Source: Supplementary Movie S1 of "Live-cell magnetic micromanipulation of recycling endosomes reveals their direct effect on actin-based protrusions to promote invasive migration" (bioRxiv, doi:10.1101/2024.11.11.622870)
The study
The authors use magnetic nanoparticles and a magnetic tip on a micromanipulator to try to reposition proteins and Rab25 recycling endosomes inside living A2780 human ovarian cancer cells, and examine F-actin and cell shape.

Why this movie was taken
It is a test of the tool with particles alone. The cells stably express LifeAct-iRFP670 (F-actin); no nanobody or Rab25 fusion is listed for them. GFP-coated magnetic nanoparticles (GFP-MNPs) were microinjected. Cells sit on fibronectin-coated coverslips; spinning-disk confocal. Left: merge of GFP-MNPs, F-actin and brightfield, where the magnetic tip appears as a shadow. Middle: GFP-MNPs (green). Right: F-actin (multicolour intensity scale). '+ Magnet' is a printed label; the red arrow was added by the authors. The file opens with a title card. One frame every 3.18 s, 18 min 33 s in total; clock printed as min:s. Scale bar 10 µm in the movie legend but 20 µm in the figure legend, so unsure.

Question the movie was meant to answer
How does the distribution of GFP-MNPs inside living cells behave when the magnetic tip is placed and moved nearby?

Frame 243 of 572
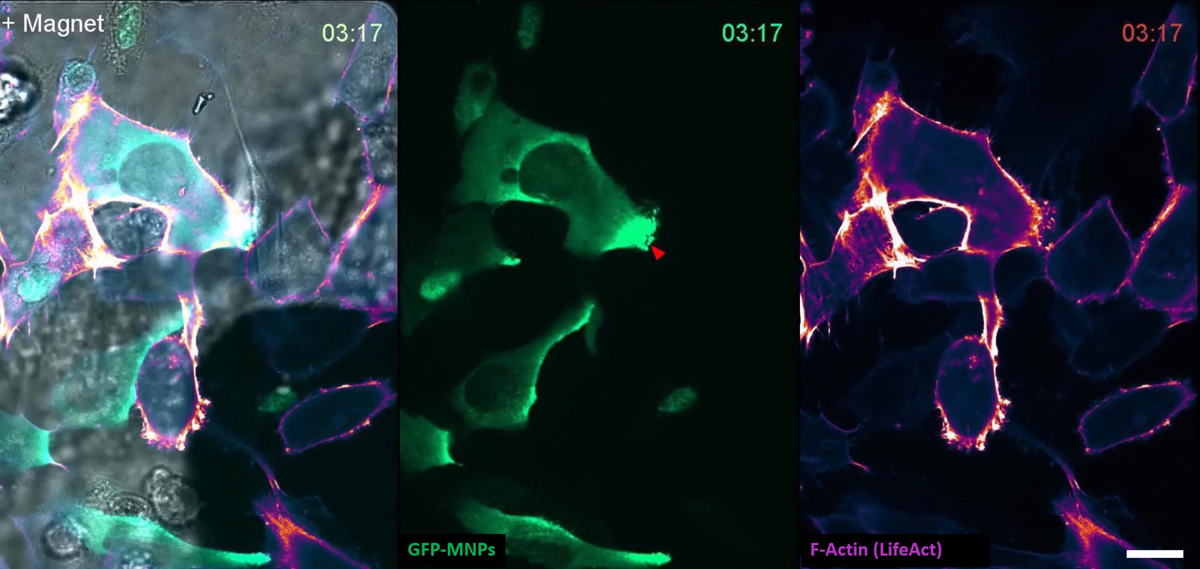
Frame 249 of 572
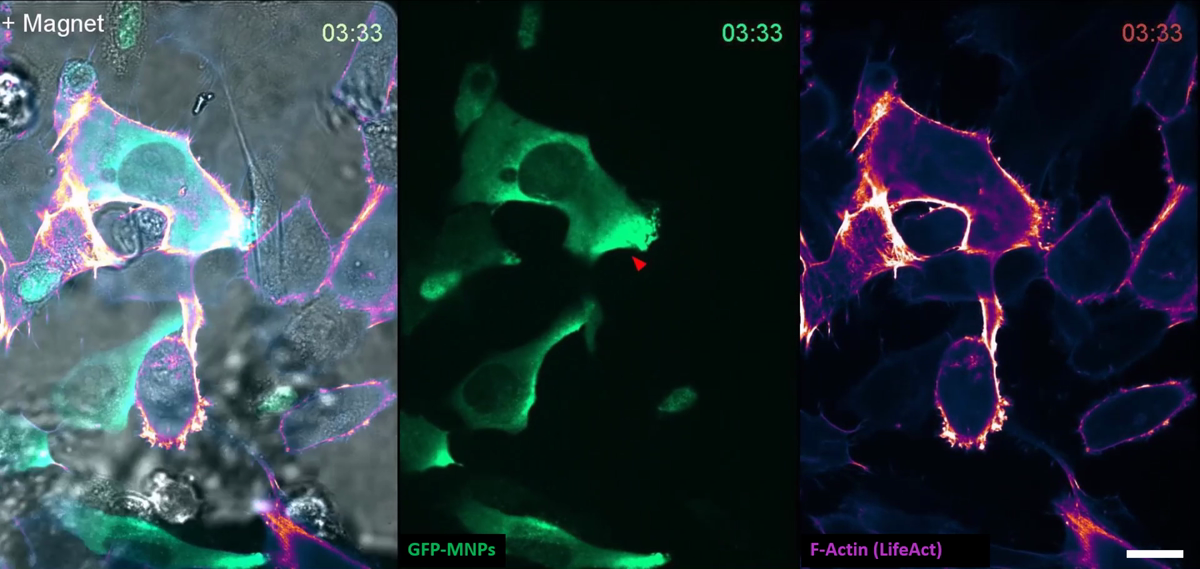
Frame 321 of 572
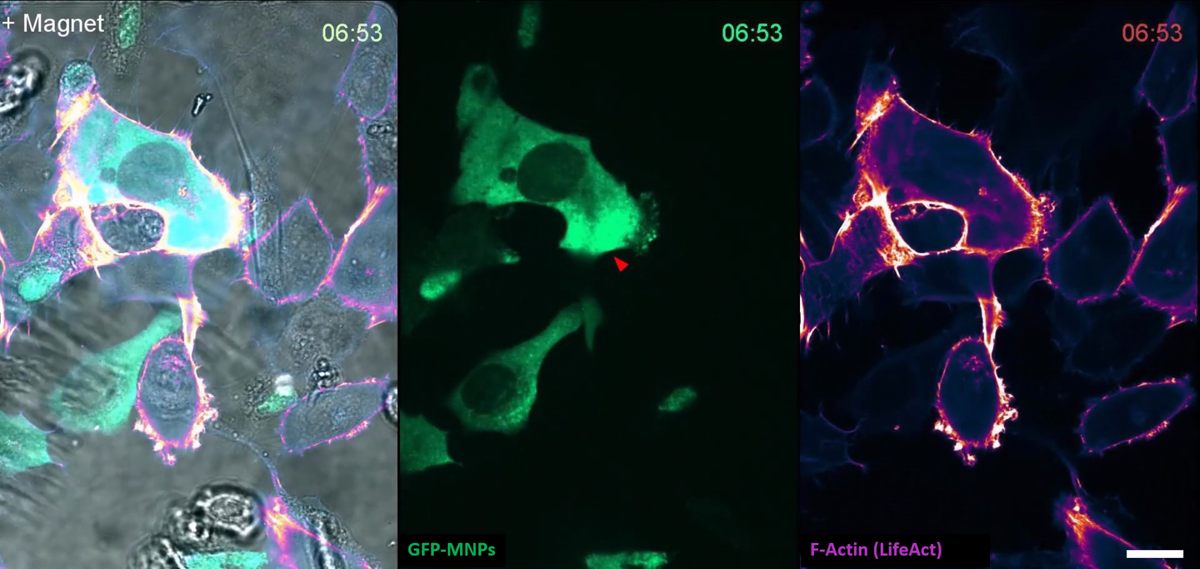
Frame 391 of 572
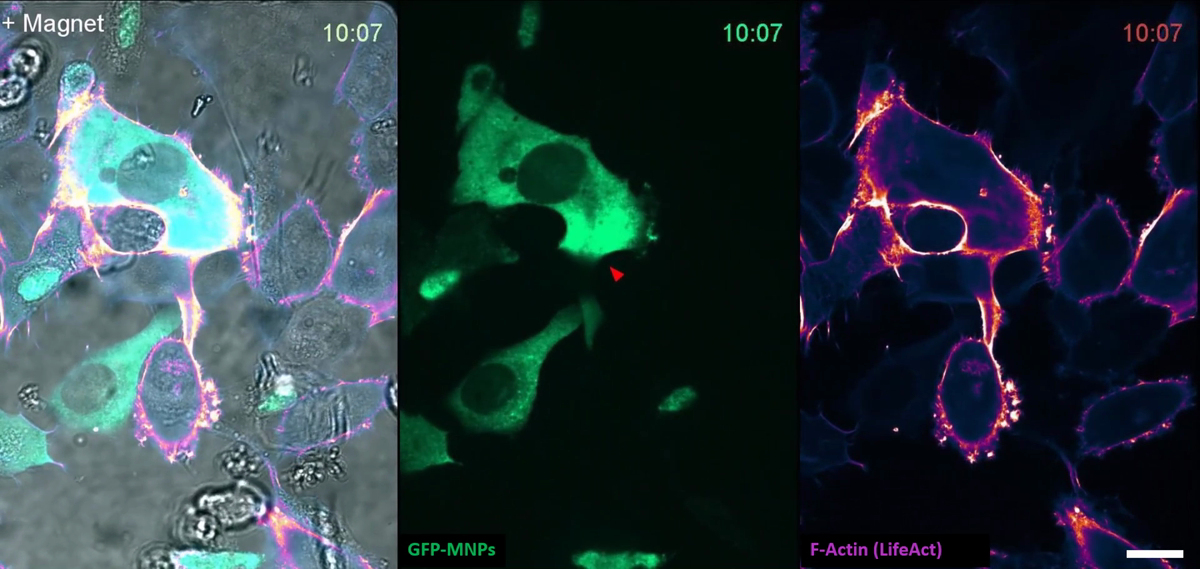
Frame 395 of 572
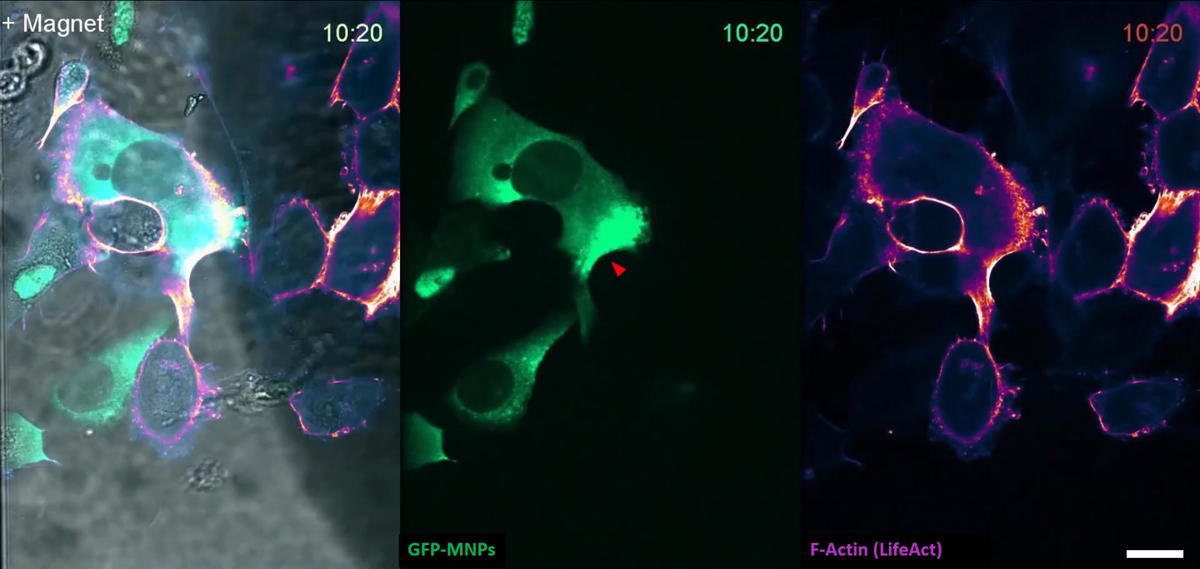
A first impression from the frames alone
A readily moved particle pool disperses very slowly, and differently in different cells. Seen: the large cell's GFP-MNP pool can shift within about ten seconds when the tip moves, yet with the tip out of view it keeps a dense lobe for over six minutes. The lower-left cell nearly evens out in about two minutes and the middle cell stays lopsided. The large cell holds a lobe again from frames 515 to 571. Known: directed drift can be faster than diffusion over the same distance, so slow relaxation alone needs no binding. Inference: the lobe could reflect residual pull, a thicker cell region, slow diffusion, reversible caging, or weak cohesion between concentrated magnetic particles. Cohesion would be the new part: the smooth compact oval at frame 401 would fit it but does not prove it.

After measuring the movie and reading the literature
Magnetic particle pool persists after magnet leaves view
In one cell, a bunch of magnetic particles stayed in place for over six minutes after the magnet left the picture, probably because the magnet was still near enough to pull and the nucleus slowed the particles' return; the cause is untested.

First, what cannot be settled: no test in this movie fully removes the magnet, and the movie made for that purpose (S11) was not supplied. Three other movies gave 0 of 3 usable release tests. The cause below is therefore inferred.

What is seen, in one large cell: a dense front pool persists in 2 of 2 intervals when the tip is out of view. Because its core is clipped and a static object brightens about 30%, I compared cytoplasm in front of and behind the nucleus in the same frames. The ratio was 0.33 before the magnet, so fixed thickness alone cannot explain the lobe. It was 1.33 at frame 249, 1.39 at 280 and 1.33 at 391. A small downward trend appears in 12 of 12 mask variants, while never-clipped front pixels rise, as spreading within the front would give. In the second interval the ratio rises from 1.53 to 1.93. The lower-left cell nearly evens out (tau 51 s) and the middle cell stays lopsided, as the first reader said.

The likeliest cause, about 65%, is residual pull, slow exchange past the nucleus, or both. The field is only about 71 or 143 µm wide and the paper reports attraction to about 200 µm. The nucleus slows the slowest mixing mode 3.4-fold in a 2D model.

Measurements against a simple residual pull: in interval 1, 3 of 4 compartments point right to lower right, but the rear does not, and the middle cell is still relaxing at 391. In interval 2 the front points lower left while the middle and lower-left cells point right. Refocusing or particles re-entering the plane remain a real rival, about 20%, since in-plane signal fell under the overhead tip.

Cohesion, the proposed novelty, gets about 3%. In the 1 clearing event, the lobe decayed with tau 26-35 s and left no clipped core, though lifting out of plane may contribute. The oval at frame 401 is 31% saturated.

The source paper reports release half-times near 10 s with the magnet out, in nanobody-expressing cells, and calls the nucleus an obstacle. It does not discuss this lobe in what I read. Minutes-long, variable, sometimes incomplete redispersal is already in print (PMC8471295). Nothing is left as established and new.

Verdict: a real, persistent lobe in one cell; an ordinary explanation is likely but untested.

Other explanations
Slow exchange past the nucleus ALONE is one arm of the joint explanation above, not a separate rival. For: slightly falling interval-1 ratio, middle cell still relaxing, rear recovering (tau 78 s normalised, 236 s raw). Against: rise in interval 2.
Focus, particles re-entering the plane, or thickness changes, ~20%. For: static object +~30%; refocus at 393; in-plane total falls 1396 to 1020 under the overhead tip and recovers later, so interval 2's rise may be particles settling back. Against: fixed thickness alone conflicts with front:rear 0.33 in the same cell before the magnet.
Trapping or caging, ~10%. For: puncta and a flat rim in the middle cell. Against: the large-cell pool clears and re-forms.
Cohesion between concentrated particles, ~3%. For: compact look at frame 401, 31% saturated. Against: 1 clearing event with no clipped core left, though part may be lifting out of plane and a field could overcome weak cohesion. No particle-dose comparison exists.

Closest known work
PMC8471295 (opened, passages read) is nearest: microinjected PEGylated magnetoferritin and nanoflower particles, attracted and released with a tip in living cells. Relaxation tau 3.1 min (magnetoferritin, injected), 0.53 min (after uptake), 7.7 min (nanoflowers, which 'did not fully redisperse'); it cites ~40 nm particles at ~10 min, range 2-35 min. Same: minutes-long, variable, sometimes incomplete redispersal. Differs: other particles and cells; magnet deliberately removed. Left as new: nothing established; only one more example, in A2780 cells with GFP-MNPs.
PMC8830762 (review, passages read): particles under 50 nm movable by fN forces.
PMC5006615 (passages read): particle agglomerates; no matching release test in those passages.
Kappen 2024, Liße 2017 and Etoc 2015: cited only, not opened.

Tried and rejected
Bare lobe brightness: rejected for clipping and a ~30% brightening of a static object. Normalising by static objects: several fits failed. Reading across frame 393: rejected for the refocus/stage change. A common residual-pull direction as proof: held in 3 of 4 compartments in interval 1, failed in interval 2, so the claim was cut back from ~75% to ~65% and no longer separates pull from slow exchange. 'Level ratio, no dispersal' as a firm claim: narrowed after 12 of 12 mask variants showed a small downward trend. Movies S2, S3, S10 as release controls: rejected.

